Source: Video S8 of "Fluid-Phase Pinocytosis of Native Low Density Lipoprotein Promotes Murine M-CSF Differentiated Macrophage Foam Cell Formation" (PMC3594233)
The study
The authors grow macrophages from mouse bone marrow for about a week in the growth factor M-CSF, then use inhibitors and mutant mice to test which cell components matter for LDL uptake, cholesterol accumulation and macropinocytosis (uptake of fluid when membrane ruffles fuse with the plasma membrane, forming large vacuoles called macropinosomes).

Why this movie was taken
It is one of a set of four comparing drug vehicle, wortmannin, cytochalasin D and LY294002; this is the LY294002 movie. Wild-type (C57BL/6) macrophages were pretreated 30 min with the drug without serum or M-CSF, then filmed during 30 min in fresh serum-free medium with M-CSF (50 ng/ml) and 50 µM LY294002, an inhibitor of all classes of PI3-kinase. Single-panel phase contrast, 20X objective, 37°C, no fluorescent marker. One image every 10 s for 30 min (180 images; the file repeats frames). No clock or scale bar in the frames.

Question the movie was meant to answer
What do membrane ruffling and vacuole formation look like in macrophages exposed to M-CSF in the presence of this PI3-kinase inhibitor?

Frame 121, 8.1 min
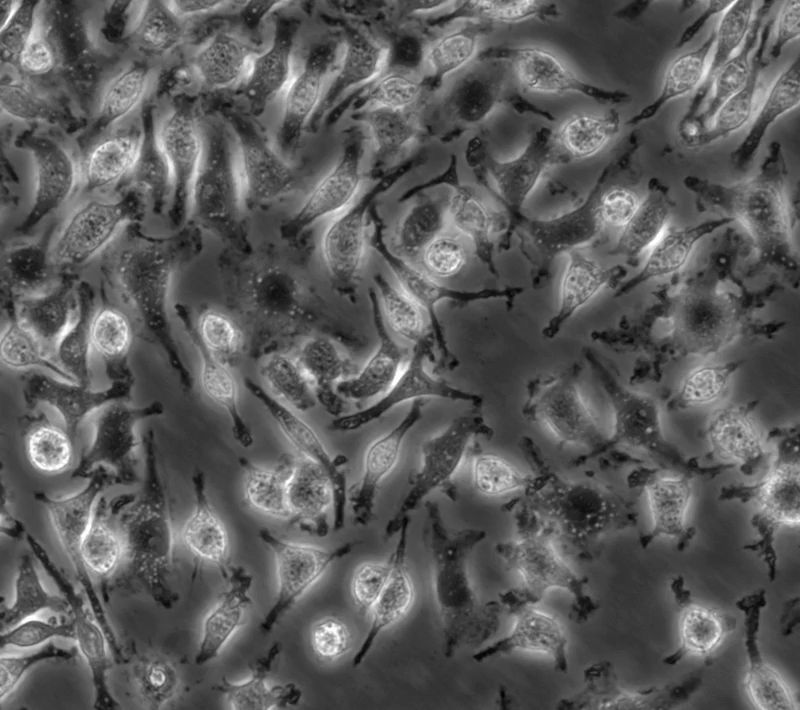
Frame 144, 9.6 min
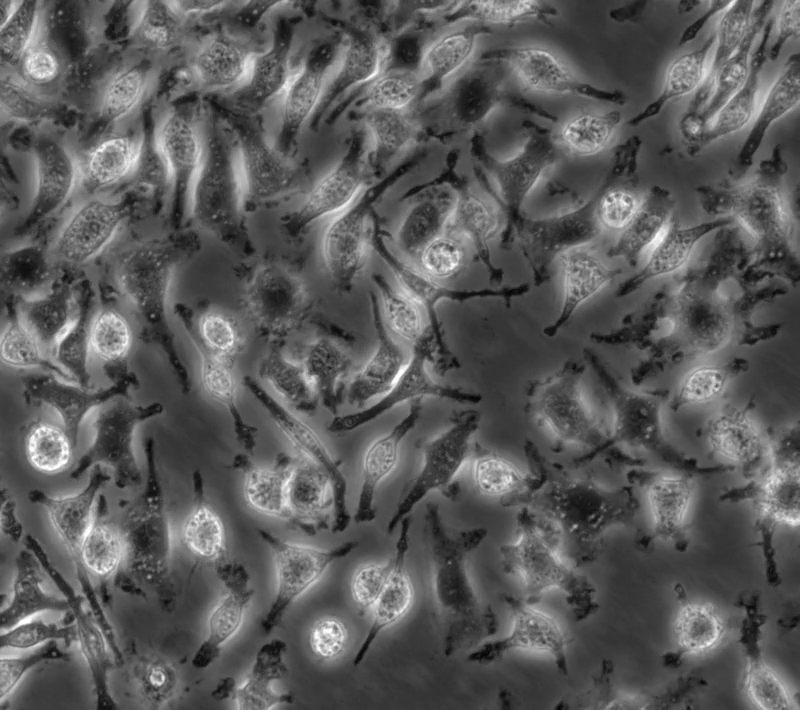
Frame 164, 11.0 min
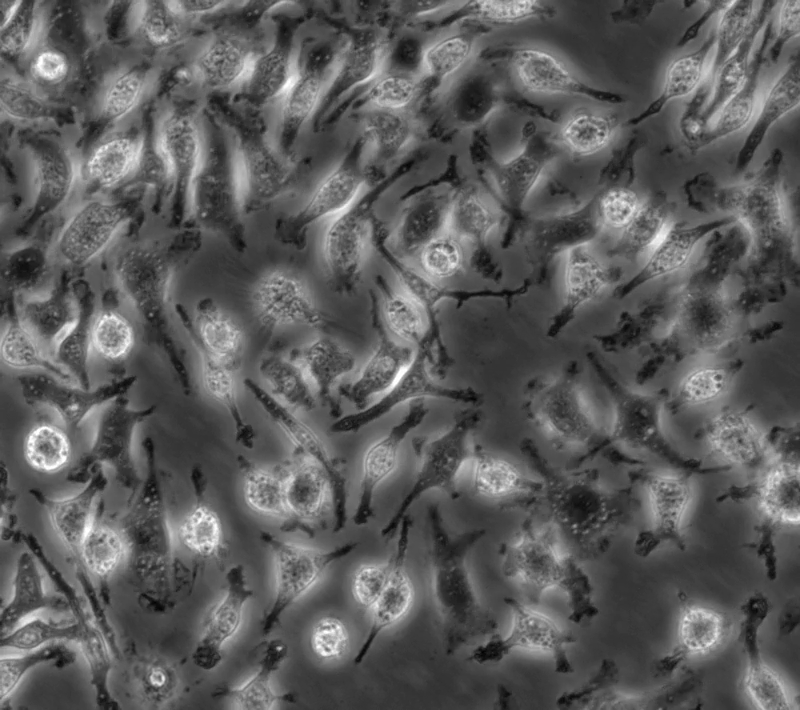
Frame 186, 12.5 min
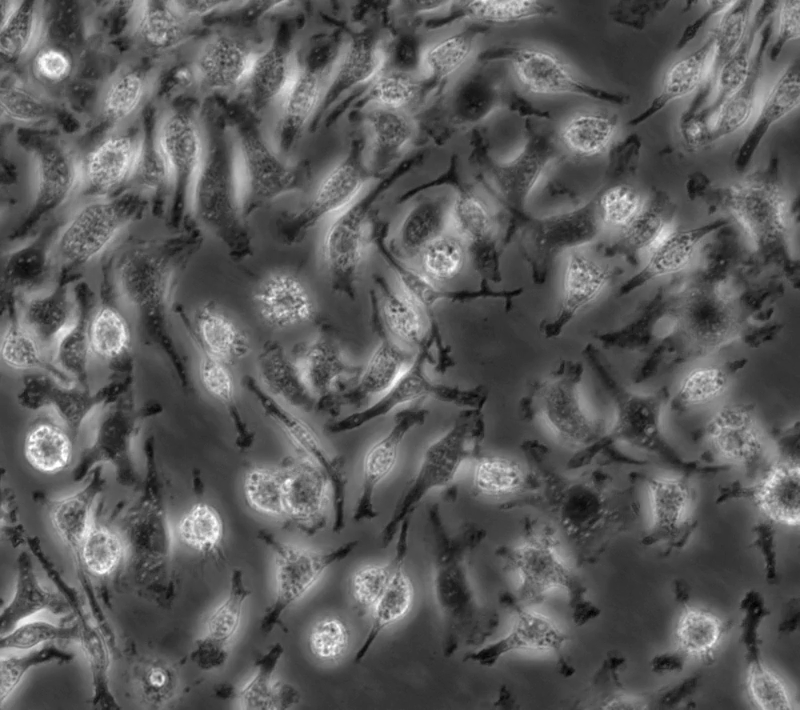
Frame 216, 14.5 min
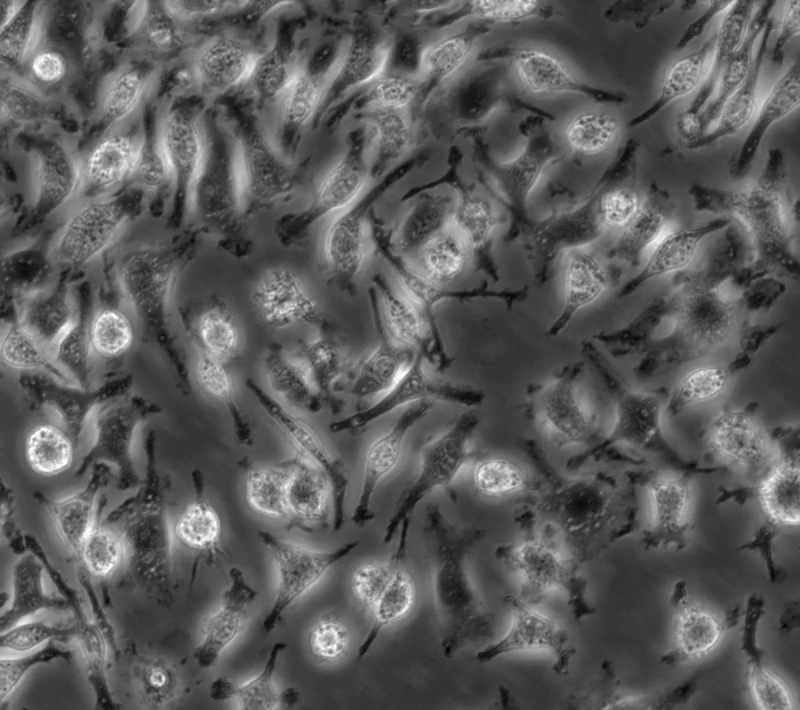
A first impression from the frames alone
Round dark compartments become distinct in cells that do not round up. Seen in frames: the central spindle cell is finely granular early, shows discrete dark round spots by about 11 to 12.5 min, and keeps larger, better separated ones to 30 min while its outline stays much the same. The elliptical cell behaves similarly from 7.5 to 9 min at about constant area. Rounding alone therefore does not explain them. Known: LY294002 also blocks class III PI3-kinase, whose loss swells endosomes, and a low-index vacuole can look dark in a thick cell when phase contrast inverts. Inference: these may be swollen endosomes or vacuoles with inverted contrast. If so, the count of bright vesicles understates vacuolation in thick cells under this drug. Lipid droplets, dense lysosomes or focus drift remain possible.

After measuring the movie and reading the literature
Dark round spots in thick macrophages under LY294002
In the one movie with the PI3-kinase inhibitor LY294002, thick macrophages hold two to four times more round dark spots, mainly small and medium ones, than in five comparison movies; most are there from the start, and what they are and whether the drug causes them is untested.

Identity and cause cannot be tested here: there is one LY294002 movie, no tracer, no marker and no focus series. What follows is what the pixels show.

Thick macrophages under LY294002 carry many round dark spots. The first reader saw these become distinct in two cells; one of the two clearly fits. In the elliptical cell large separate spots appear between about 7 and 9 min and widen from 5.1 to 7.5 px by 17-23 min, then fall to 5.8 px. The spindle has dark spots from the start; its large ones rise from 0.3 to 1.4 per frame at almost unchanged width. Large spots rise in 30 of 35 thick-cell windows, 0.96 to 1.51.

That rise is not specific to the drug. Across the field round spots increase 20% under LY294002 but 35% under GW2580 and 13% in vehicle; large spots rise 27% under LY294002 and 19% under cytochalasin D. Sharpness in thin regions also falls; blurring early frames reproduces little of the rise, but blur is not real defocus. Constant cell area was not established, and the elliptical cell looks brighter and more compact as its spots appear.

The level differs more than the trend. Round dark spots number 10 to 12 per 10,000 px of bright body under LY294002 against 3 to 5 in 5 of 5 other movies, from the first minutes on. The excess is in small and medium spots: the largest class hardly differs from cytochalasin D, and a looser detector found no excess over it. Abnormal swelling is therefore not shown.

Contrast inversion is plausible, on two cells. A flat LY294002 cell shows bright round vesicles, then within about a minute becomes a bright body with dark spots. A thick vehicle cell has dark compartments while flat neighbours have bright ones. If so, counting bright vesicles alone misses some compartments; how many is unknown.

Class III PI3-kinase loss is a poor fit. Wortmannin cells lack the excess, although loss of wortmannin activity in medium is a possible escape (established chemistry, untested). PMC8946653, the nearest paper opened, finds its Rab11a-endosome effects with selective class III inhibitors but not with LY294002 or wortmannin. An off-target action of LY294002 or a culture difference fits as well.

The passages read do not discuss the spots; Figure 4D shows the speckling unmarked, and Figure S5C is too saturated to judge. Fluid-tracer loading in replicate LY294002, wortmannin and class III-selective cultures would decide.

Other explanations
1. Slow upward focus drift into thick bodies. For: thin regions lose sharpness as large spots rise. Against: weak detrended correlation; blur does not reproduce the rise; the elliptical change is quick and local. Vehicle also softens (0.146 to 0.133), with a small rise. Blur is not true defocus. About 25% that it explains most of the time trend; unlikely to explain the density difference between movies.

2. Cell thickening alone makes old compartments visible. For: the flat cell changes within a minute and the elliptical cell brightens. Against: the thick cells seen in wortmannin and cytochalasin D galleries are mostly spot-poor. About 40% for the single-cell time courses.

3. Dense lysosomes or lipid droplets. For: dense bodies can look dark in phase contrast, and the excess is in smaller spots. Against: round vesicles in the flat cell are bright; no LDL is listed in this protocol. About 25%.

4. New macropinosomes from leftover ruffling. In the elliptical cell a dark arc at its upper-right pole at 460-480 s is a round spot by 520-530 s. About 20% for that spot; the field is already spotted at frame 1.

5. Culture, density, illumination or field differences, with one movie per drug; the bright-body area used as divisor includes halo. About 25% for the between-movie difference.

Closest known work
Nearest opened: PMC8946653 (passages). Selective class III inhibitors enlarge and vacuolate endosomes, in some cells within an hour; its Rab11a effects were not seen with LY294002 or wortmannin, and it warns of off-target effects of both. Differs: Balb 3T3 and HeLa cells, fluorescence. Left as new: only that one LY294002 macrophage movie has more round dark spots than one wortmannin movie.
PMC3594233 (opened, passages and two figures): same movie; speckling visible in Figure 4D, not described.
PMC4310286 (passages): bone-marrow macrophages; LY294002 blocks cup closure; authors state LY294002 and wortmannin hit additional targets. No dark compartments in the passages read.
PMC4339697 (abstract opening only): LY294002 reduces macropinocytosis and modified-LDL uptake in human macrophages.
PMC11171791 (abstract opening only): PIKfyve inhibition enlarges lysosomes and vacuolates macrophages; a possible off-target route, untested here.

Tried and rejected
A loose dark-spot detector gave LY294002 30.9 to 28.9 and cytochalasin D 28.4 to 31.2 per 10,000 px: no LY excess over cytochalasin D and no rise (wortmannin 20.7 to 19.9, vehicle about 12). Overlays showed many non-round hits, so a roundness test was added; the separation from cytochalasin D depends on it. Even then the largest class (sigma >=2.7 px) does not separate LY294002 (1.8-2.1) from cytochalasin D (1.5-2.0). An LY-only rise over time was rejected because GW2580 rises 35%. Checks returned nothing and were repeated in shorter form. Frame-wide sharpening was rejected: sharpness falls. Single vesicles could not be followed by eye from bright to dark. Searches found no direct match.

